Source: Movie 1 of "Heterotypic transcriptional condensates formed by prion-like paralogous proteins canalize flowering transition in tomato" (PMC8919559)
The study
The authors study ALOG-family transcription factors of tomato, TMF and its paralogs (the TFAM proteins), which act in the shoot meristem. They combine mutant plants with tests of how the proteins behave in cells and as purified proteins.

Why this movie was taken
It is part of the in vitro description of the individual proteins; matching movies were made for TFAM2 and TFAM3. There are no cells here: GFP-TFAM1 was made in E. coli, purified, and diluted into buffer (50 mM Tris-HCl, pH 7.4); such samples were imaged in a 384-well plate by confocal microscopy. The matching figure panel gives 15 µM protein and 25 mM NaCl, which probably apply here too. Green is GFP, so it marks TFAM1 protein; no other label is used. Single panel, one field of view, no bleaching step described for this movie. Scale bar 10 µm. The time between frames is not given and no clock is printed.

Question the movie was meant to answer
How do GFP-TFAM1 assemblies behave over time in solution, including when they are close to one another?

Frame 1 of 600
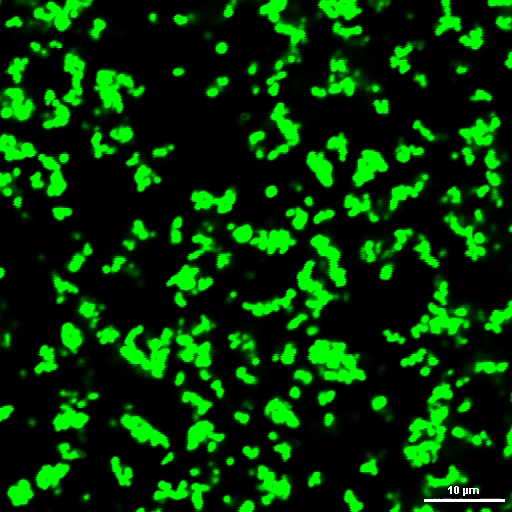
Purified GFP-TFAM1 has separated from the buffer into dense, protein-rich bodies, with little signal left between them, although the display is too clipped to measure the dissolved pool. TFAM1 is an ALOG transcription factor. In the shoot meristem, its relative TMF is known from other work to hold back flowering by repressing target genes, and to form condensates through disordered regions and cysteine oxidation. Here there is no DNA, partner protein or cell, so any assembly reflects TFAM1's own self-association, plus whatever the GFP tag and low salt contribute.

The assemblies are not isolated spheres. Compact units about 1 µm across are joined into short chains, branched clumps and lumps several micrometres long, many keeping knobbly outlines and notches between units. The units therefore adhere, but surface tension has not pulled most clusters into a round shape. That suggests a viscous, gel-like or solid material, though droplets caught soon after contact could look similar. Fainter, blurred bodies probably lie out of focus.

One frame cannot separate these options. The movie tests whether touching assemblies merge and round up, as liquids would, or stick and keep their shapes; the saturated signal hides internal structure.

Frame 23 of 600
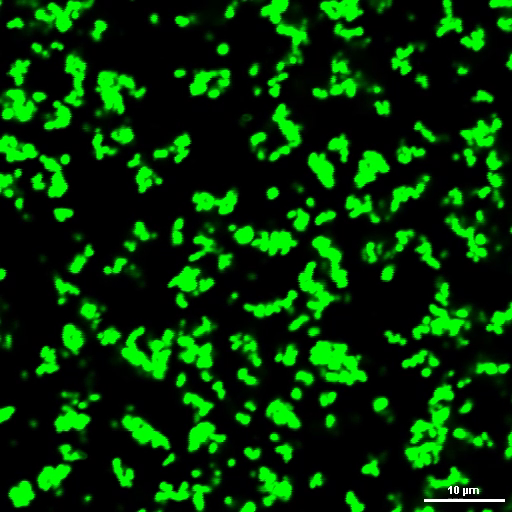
GFP-TFAM1 clusters are growing by gaining ready-made pieces, with no visible fusion so far. A lumpy cluster several micrometres long comes into view beside an isolated pair of units in the upper part of the field, partly by frame 12 and fully by frame 16. It then stays against them, closely enough to suggest adhesion. By frame 23 a second multi-unit cluster has appeared at the end of a short rod below it. Both arrive already knobbly, so they probably settled or diffused into the focal plane from the solution above; condensation of dissolved protein on the spot would be expected to start small and swell.

Early on, a small body beside a curved cluster at the left shifts toward a larger neighbouring lump, so not every piece was firmly held. Elsewhere, clusters keep their notches and branches. The first newcomer shows no rounding over about seven frames, which favours sticky, slowly relaxing material, but without a frame interval slow liquid coalescence remains possible.

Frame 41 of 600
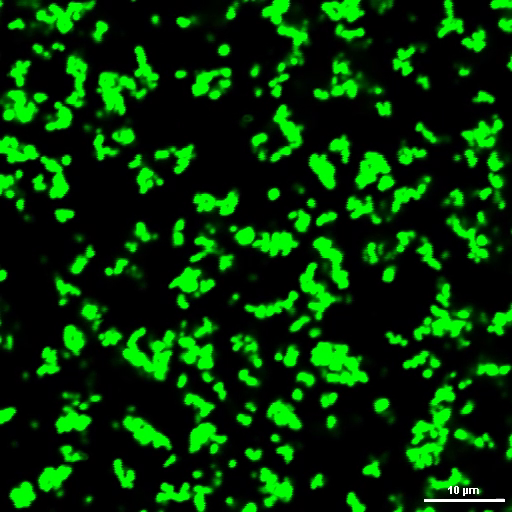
GFP-TFAM1 clusters are still growing by capture of preformed pieces, and the new arrivals shift briefly before they lock in place. The cluster that had just reached the short rod changes outline by frame 26, its upper end leaning away from the rod, then holds that shape through frame 41. This looks like a loosely held piece tilting or sinking until it gains more contacts; liquid relaxation would be expected to smooth and round it, and its edges stay angular.

A branched chain several micrometres long comes into focus beside the side arm of a large cluster in the upper left, partly by frame 38 and more fully by frame 41, probably settling from above. A smaller body has also joined the lower edge of a large lump right of centre.

Long-standing neighbours keep their notches and gaps. Together this favours adhesive, slowly relaxing or solid-like assemblies, though the latest arrivals are too recent to judge.

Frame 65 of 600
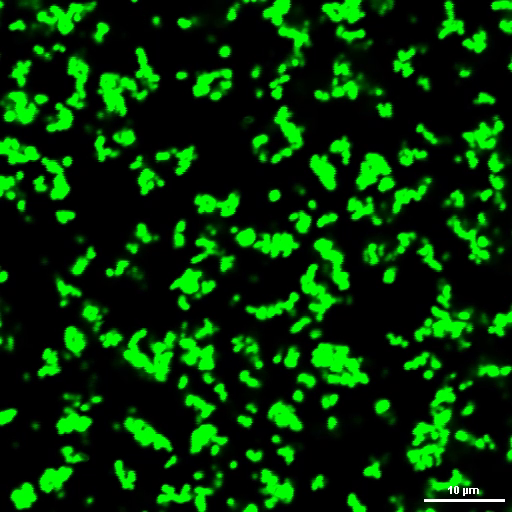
GFP-TFAM1 assemblies have nearly stopped rearranging: no clear new arrival, fusion or break-up is visible over these 24 frames. The recent captures now serve as a test of the material. The branched chain that came down beside the large upper-left cluster keeps its narrow, kinked form, and the small body at the lower edge of the lump right of centre is still set off by a notch. Liquid droplets with low viscosity would be expected to widen such contacts and round up, so the junctions probably hold through adhesion with little flow of protein across them. Very slow coalescence stays possible without a known frame interval.

The clusters keep their spacing apart from a slight shift shared by the whole field, which is drift. This fits assemblies resting on, or stuck to, the well bottom. Immobility would also prevent close neighbours from meeting, so gaps that persist between them say little about whether they could fuse.

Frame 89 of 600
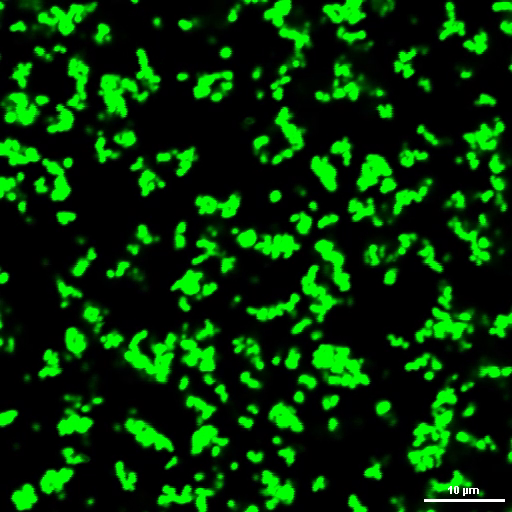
A small preformed GFP-TFAM1 piece is captured in the upper left, while the larger assemblies stay locked in place. By frame 74 the piece moves freely near the upper tip of the branched chain, touches that tip about frame 77 and leaves. What is probably the same piece then reappears and by frame 85 sits beside a two-unit body nearby, where it stays as a separate small lobe. A first contact therefore need not bind, yet a later one can hold within a single frame, as expected for adhesion with limited efficiency.

The long knobbly chain near the centre keeps its bends, and the large lump below it keeps the cleft between its upper mass and lower arm, so established contacts are not widening.

Small isolated bodies persist beside much larger neighbours without visibly shrinking. That gives no sign of protein passing from small assemblies to large ones, although such ripening can be very slow and clipping would hide modest changes. Adhesive, arrested clusters fit, but a very viscous liquid is not excluded.

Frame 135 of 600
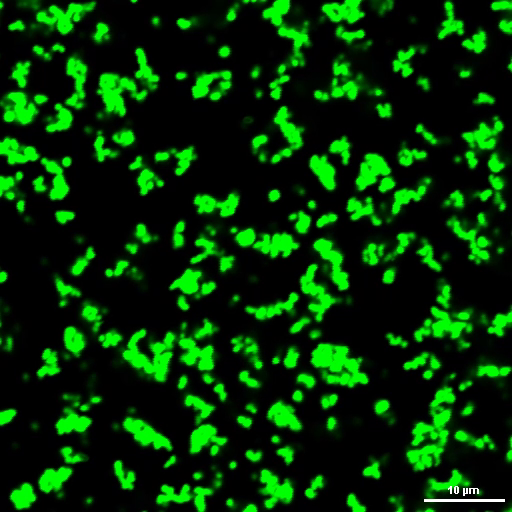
One preformed GFP-TFAM1 piece is captured near the lower edge, just right of centre, while the rest of the population stays arrested. The piece, roughly 1 µm across, is free below a small two-unit cluster at frame 109, is out of view for two frames, and by frame 113 has joined the cluster's lower end. The cluster has become one unit longer, so end-on addition can extend a chain. The new unit does not blend in: the neck between it and its neighbour stays dimmer than either through frame 135.

The branched chain captured before frame 41 offers the longer test: after more than 90 frames against the upper-left cluster, its arms are still narrow and kinked. Small bodies lying just off larger lumps also keep their gaps, so any attraction between them does not overcome their hold on the surface or neighbouring material. This strengthens the case for adhesion with very slow or no internal flow, although shape alone cannot show whether TFAM1 molecules still exchange within each assembly.

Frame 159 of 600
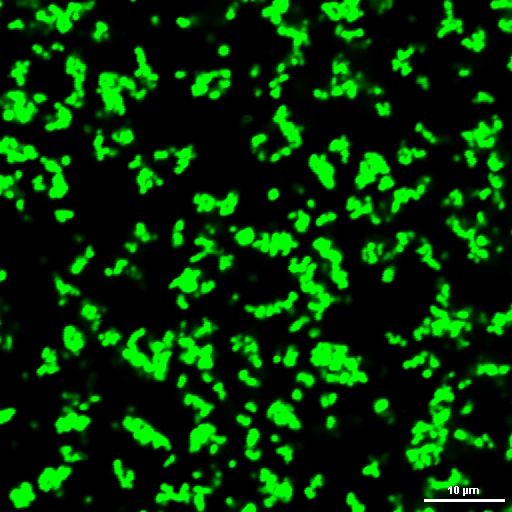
Two preformed GFP-TFAM1 pieces are captured, and one of them first touches a different body and leaves it. A multi-unit piece is free in the buffer beside the large branched cluster right of centre at frames 145–146. By frame 147 it has joined that cluster's upper arm, turning a single upright process into a forked, knobbly one. It settles slightly and then holds that form through frame 159, with a cleft between the old arm and the new one.

Lower down, an irregular piece lies against a small isolated body at frame 151, leaves it by frame 152, and by frame 156 has come to rest about 2 µm away on top of a small C-shaped body. Close approach therefore does not always produce a lasting bond, although the piece may have passed just above the first body.

Neither newcomer rounds up, while established clusters stay fixed. Growth still looks like adhesion of slowly relaxing pieces, but these contacts are too recent to rule out slow coalescence.

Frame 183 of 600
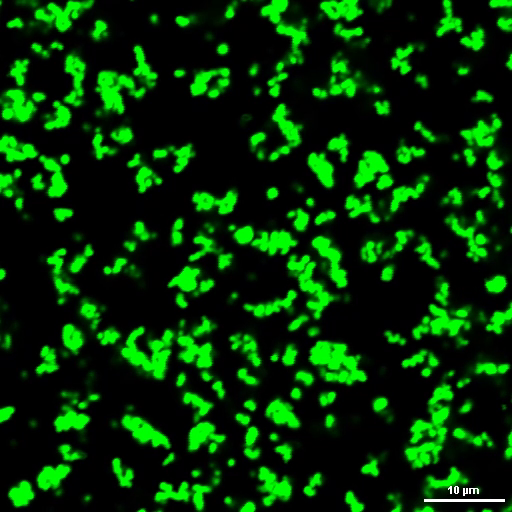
Two preformed GFP-TFAM1 pieces arrive, and one binds while the other stays free. At the left, a kinked, multi-unit piece a few micrometres long tumbles into view from frame 167, moves toward a kinked cluster below it, and by frame 175 sits at that cluster's upper end. It is still there at frame 183 as a knobbly extension, so it probably adhered end-on, without blending in.

At the right, a compact lobed assembly 2 to 3 µm across enters the plane by frame 171, just below a branched cluster. It then wanders about 1 µm per frame and 2 µm per four frames, changing direction, and reaches open space by frame 183. Its changing outline probably reflects tumbling rather than flow. It passes close to the branched cluster without visibly binding.

If this wandering is Brownian in water, a body this size would need one to a few seconds for each frame's displacement. By that rough guess, older junctions have stayed unrelaxed for minutes, which argues against a low-viscosity liquid.

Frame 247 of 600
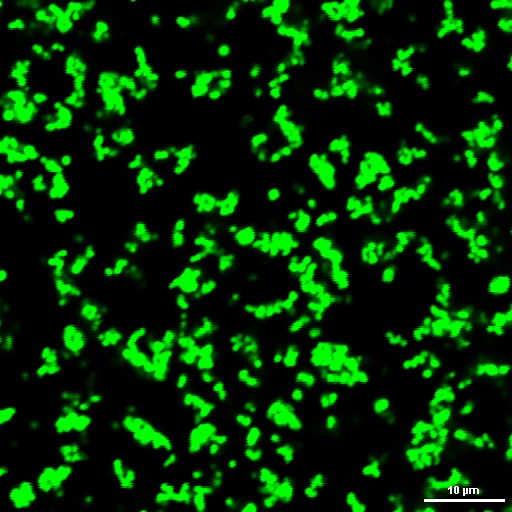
The free GFP-TFAM1 assembly that had been wandering at the right is caught almost at once: from frame 184 it stays within about 0.1 µm of one spot through frame 247, after steps of about 1 µm per frame. So abrupt a stop in open space means it has probably stuck to the well bottom, or to material just below focus. It keeps an oval, slightly angular outline and does not become rounder after landing.

Left of centre, a row of dim beads already projecting from one cluster is lengthened by a single unit. A small free body moves through the buffer above it, reaches the outermost bead at frame 210 and is fixed there by frame 211. The row now nearly reaches the cluster above, with a narrow dark gap still between them. The new bead sits about 1 µm from its neighbour and stays distinct, so filament-like chains can grow by end-on addition of ready-made units without merging.

Neither flanking cluster is drawn toward the other. Older notches and kinks persist, again favouring adhesion without appreciable flow.

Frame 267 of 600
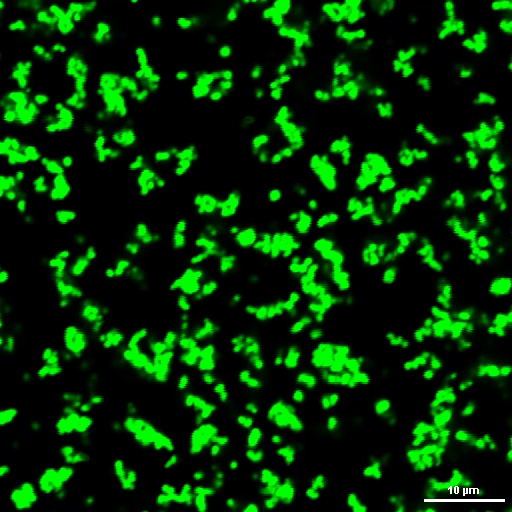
GFP-TFAM1 assemblies on the surface stay arrested over these 20 frames, but loose pieces are still passing among them. At frame 247 a small free piece lay over a lobed cluster near the lower left, and by frame 249 it has gone, leaving the cluster as it was before the visit; that is why the cluster looks slimmer. A compact oval body, possibly the same piece, then drifts through open buffer nearby in frames 253–257 and leaves the plane. Touching, or passing just above, a cluster therefore does not always lead to capture.

The row of small bodies left of centre keeps its new end bead, and its beads stay separate. A thread of low-viscosity liquid would be expected to retract or gather into fewer, rounder drops, so the beads are probably stiff or pinned to the well bottom. The formerly wandering assembly at the right also keeps its place and oval outline, which supports its capture by a surface. With no new lasting contact, these frames add persistence rather than a fusion test.

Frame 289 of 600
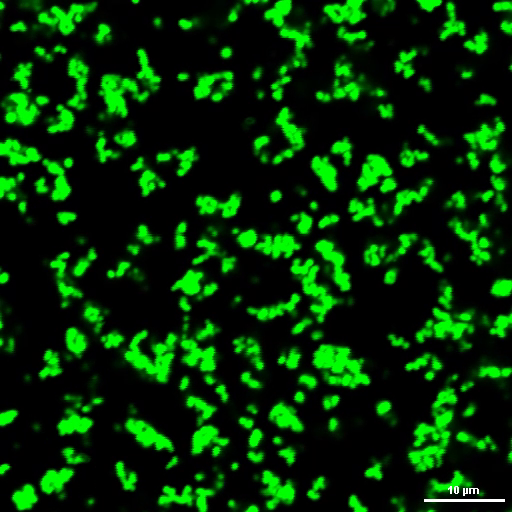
One more large GFP-TFAM1 assembly reaches the imaged plane, and it touches a neighbour several times before settling without binding it. The body, about 3 µm wide, comes in at the upper edge, right of centre, by frame 276. From then to frame 287 it moves in and out of the field and repeatedly lies against the tip of a narrow upright arm of a neighbouring cluster. By frame 288 it has moved away from the arm, and at frame 289 it rests about 1 µm from it. These contacts left no bond and did not bend or thicken the arm, although the body may have lain partly above it. Adhesion between TFAM1 assemblies thus seems inefficient per encounter, and the small contact area at an arm's tip may be one reason.

Elsewhere I see no merger, break-up or rounding. The bead row left of centre keeps its separate units, and the large lump below the central chain keeps its cleft. This adds persistence to the case for junctions with little flow, but cannot exclude a very viscous liquid.

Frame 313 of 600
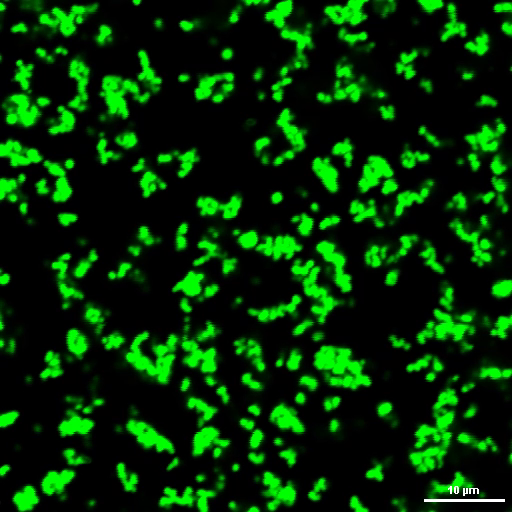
One small preformed GFP-TFAM1 piece is captured while the rest of the population stays arrested. Near the left edge, in the upper part of the field, a piece under 1 µm across moves through open buffer in frames 295–297 and by frame 299 sits on top of a lobed cluster. It remains there through frame 313 as a distinct knob, with a dimmer neck below it. Units this small are thus still loose and sticky, and contact again adds a lobe without rounding the cluster.

The large newcomer at the upper edge, right of centre, now keeps its place relative to its neighbours, apart from the small drift shared by the field. It has therefore probably stuck to the well bottom or to material just out of focus, which again points to surface capture as what ends movement. Its shape is cut off by the edge, so it cannot show whether it relaxed after landing.

Side-by-side units in the central clusters keep their narrow clefts, and the knobbly chain keeps its bends. Continued stillness favours contacts with little flow.

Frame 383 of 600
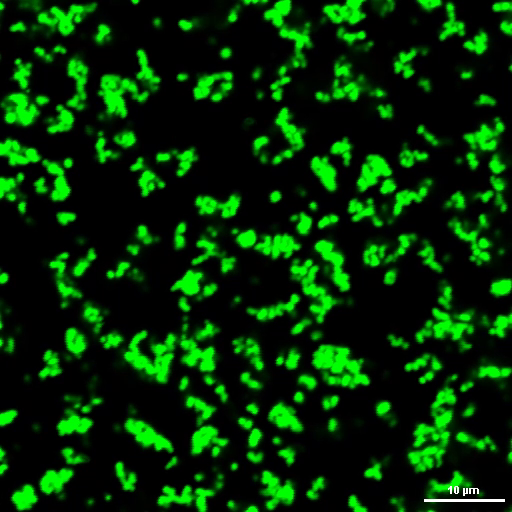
A free GFP-TFAM1 body is captured end-on at the lower right, giving a fresh look at a new junction. The body, about 1 µm across, wanders nearby from about frame 320 and by frame 330 has joined a small round body at the lower end of a short cluster, making a two-unit rod. Over the next 50 frames the pair neither shortens nor rounds, and the waist between the units stays dimmer than either. Two low-viscosity droplets would be expected to fill that waist, so the units adhere with little visible flow between them.

Other small pieces have settled: a tiny body near the lower left corner by frame 322, and a second lobe just above an older body at the left edge, near the bottom, by about frame 325. Neither has visibly blended with a neighbour.

Elsewhere the population stays arrested. In the large lump below the central chain, units only a fraction of a micrometre apart keep the cleft between upper mass and lower arm. The bead row left of centre keeps its separate units, though its outermost bead has grown dimmer.

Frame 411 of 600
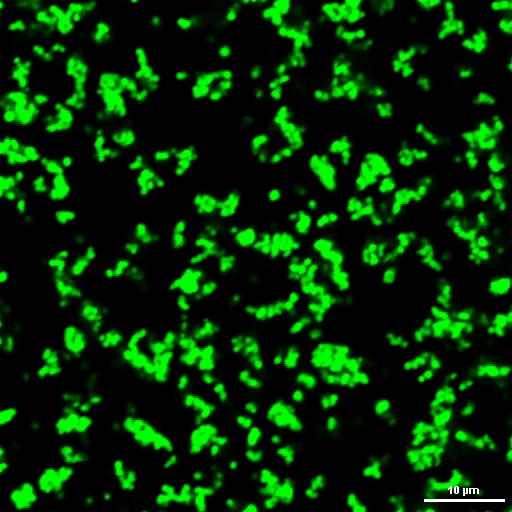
GFP-TFAM1 assemblies stay arrested over these 28 frames: I see no lasting capture, merger, break-up or rounding, only a shared drift of a fraction of a micrometre. Side-by-side units in the cluster above the central chain remain separated by narrow clefts, and the bead row left of centre keeps its separate units.

The one clear sign of mobility is a small body near the left edge, in the lower part of the field. It appears in open buffer at frame 392, within a few micrometres of an elongated neighbour, and is gone by the next frame. It was probably a free piece passing through the focal plane, so some small assemblies are still suspended this late. It did not visibly bind, but its neighbours are not close enough for this to test adhesion.

The second lobe that recently settled at the left edge remains distinct from the older body below it, again without visible blending.

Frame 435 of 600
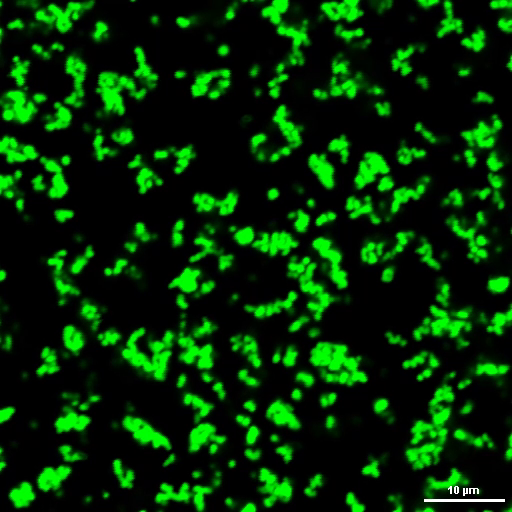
GFP-TFAM1 assemblies stay arrested over these 24 frames: I see no lasting capture, merger, break-up or rounding, only a shared drift of about 0.2 µm. Once that is set aside, nearly all isolated bodies of about 1 µm or more stay within a few hundredths of a micrometre of their place, whereas free ones move about a micrometre per frame. They are therefore probably stuck to the well bottom or to material just out of focus. A rare exception, a small body next to a larger one just left of centre, wobbles by about 0.1 µm without leaving, as if held by a flexible tether.

In the upper half, near the centre, a small free piece lies against two bodies of an arc-shaped group in frames 424–426 and is gone by frame 427, another brief encounter without capture.

The knobbly chain near the centre keeps its bends, and closely packed units in the cluster above it and in the large lump below keep their clefts. This fits stiff junctions with little protein flow, although surface pinning could hold the chain's shape as well.

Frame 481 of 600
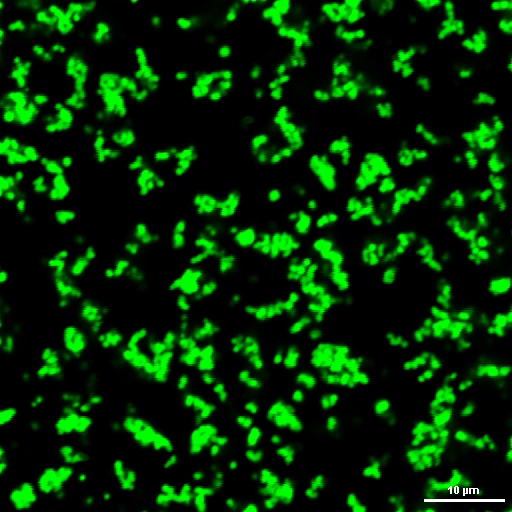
The GFP-TFAM1 network stays arrested, with only a trickle of small pieces still being added to the imaged plane. Two arrive near the lower left. One roams the open buffer from frame 452 and comes to rest by frame 462 as an elongated body about 1 µm long, just off the upper left of a large cluster. The other, rounder, appears at frame 454–455 and stops by frame 457 beside another cluster. Both then hold their places through frame 481, so the well bottom, or material just below focus, has probably caught them. Each remains separated from its larger neighbour by a visible gap, so surface capture has come before any contact that could test fusion.

Elsewhere I see no merger, break-up or rounding. The bead row left of centre has not retracted in about 270 frames since its last unit was added. That end bead is only about half as bright as at first, while its neighbour has faded far less. It may have sunk or tilted out of focus, or lost protein; the movie cannot say which. Internal exchange of TFAM1 molecules remains untested here.

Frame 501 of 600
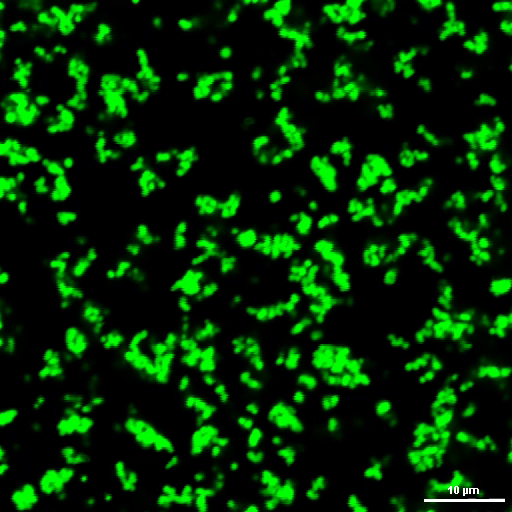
GFP-TFAM1 assemblies stay arrested over these 20 frames: I see no lasting capture, merger, break-up or rounding, only a shared drift of about 0.2 µm.

The two small bodies recently caught near the lower left move only with that drift, each still with a gap to its larger neighbour. One small piece remains mobile: near the upper edge, left of centre, a body under 1 µm across lies close to a small isolated one at frame 487, then appears some micrometres farther along at frames 488 and 490, and is gone by frame 491. If this is a single piece, it came close to a neighbour and moved on without binding.

The bead row left of centre keeps its separate beads, and the V-shaped cluster beside it keeps its open arms. These shapes remain consistent with stiff or pinned material, but the short interval adds only persistence, and does not show whether TFAM1 molecules exchange within the assemblies.

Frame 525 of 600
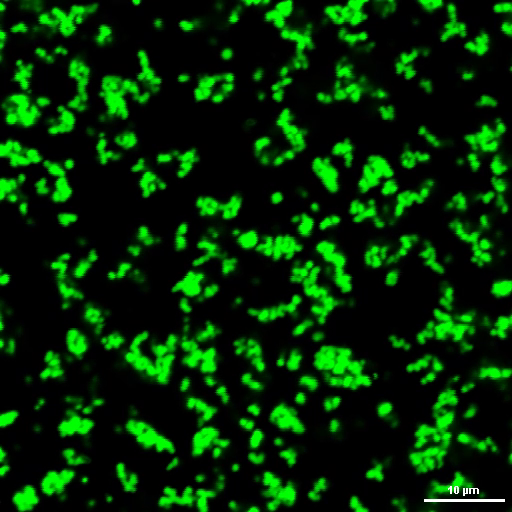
GFP-TFAM1 assemblies stay arrested over these 24 frames: I see no lasting capture, merger, break-up or rounding, and the whole field shares a drift of only about 0.2 µm. In the central clusters, rod-like units lying side by side keep their narrow clefts, and the round body at the end of one of these clusters stays distinct from its ribbed neighbour. If protein flowed readily across such short contacts, the clefts should fill and the outline should smooth.

A faint speck moves down along the right side of the large lump below the central chain, seen at frames 521 and 523–525. Its stepwise shift makes a very small free piece, or one just out of focus, more likely than noise. It comes close to the lump's edge but is not yet attached.

The interval adds persistence to the case for adhesive, slowly relaxing or solid-like material. It does not test fusion afresh, since no pair newly comes into lasting contact.

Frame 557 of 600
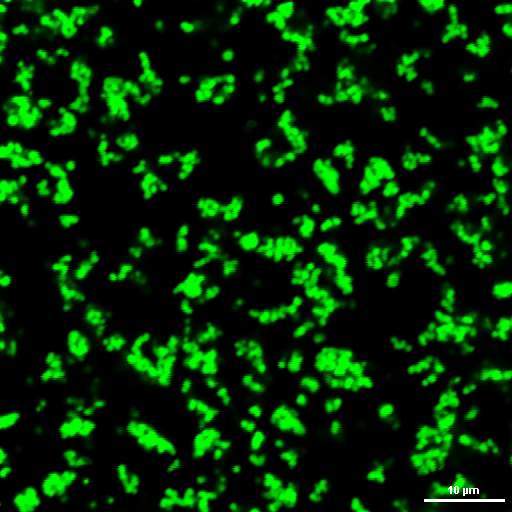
GFP-TFAM1 assemblies stay arrested over these 32 frames: I see no lasting capture, merger, break-up or rounding, only a shared drift of about 0.2 µm. The tiny piece that had come close to the large lump below the central chain is gone by frame 526 and does not return, so it passed by without being added.

A ring-like cluster in the upper part of the field, left of centre, gives another view of the material. It was made when a captured piece closed around a pair of older units, and the joined units still surround a darker, buffer-like gap somewhat over 1 µm wide that neither narrows nor fills. In a low-viscosity liquid, surface tension would tend to close such a gap or break the ring into rounder drops. The ring therefore probably keeps its shape through stiff contacts, helped by adhesion to the well bottom. As before, this is persistence without a newly touching pair, so very slow flow and molecular exchange remain untested.

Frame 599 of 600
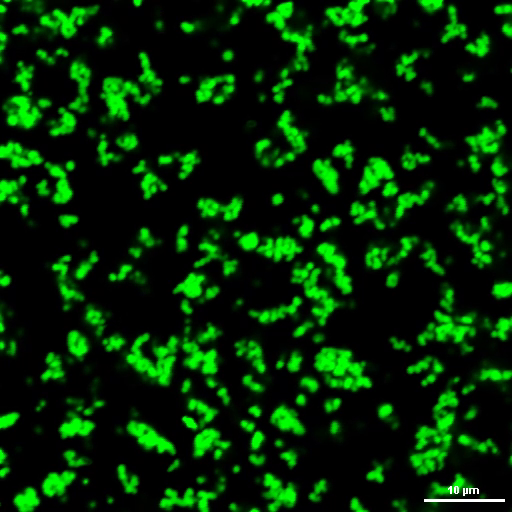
A last preformed GFP-TFAM1 piece reaches the imaged plane as the series ends, while the rest of the population stays arrested. Faint and moving from about frame 587, it enters the space between two clusters in the lower part of the field, left of centre, by frame 591. From frame 593 to 599 it stays there as an angular body between 1 and 2 µm long. It rocks or bobs in that place, since its brightness and outline change from frame to frame while its position hardly does. It is therefore probably held, but not yet firmly. It keeps a separate outline from both neighbours, and this short time cannot show whether it binds or fuses.

Elsewhere I see no merger into rounder bodies and no break-up, and the ring-like cluster keeps its open centre.

Over the whole series, growth came from piecewise capture, and touching units kept their clefts. TFAM1 alone, with its GFP tag, thus behaves as adhesive, gel-like or solid-like material. Surface pinning, an unknown frame interval and untested molecular exchange leave a very viscous liquid possible.

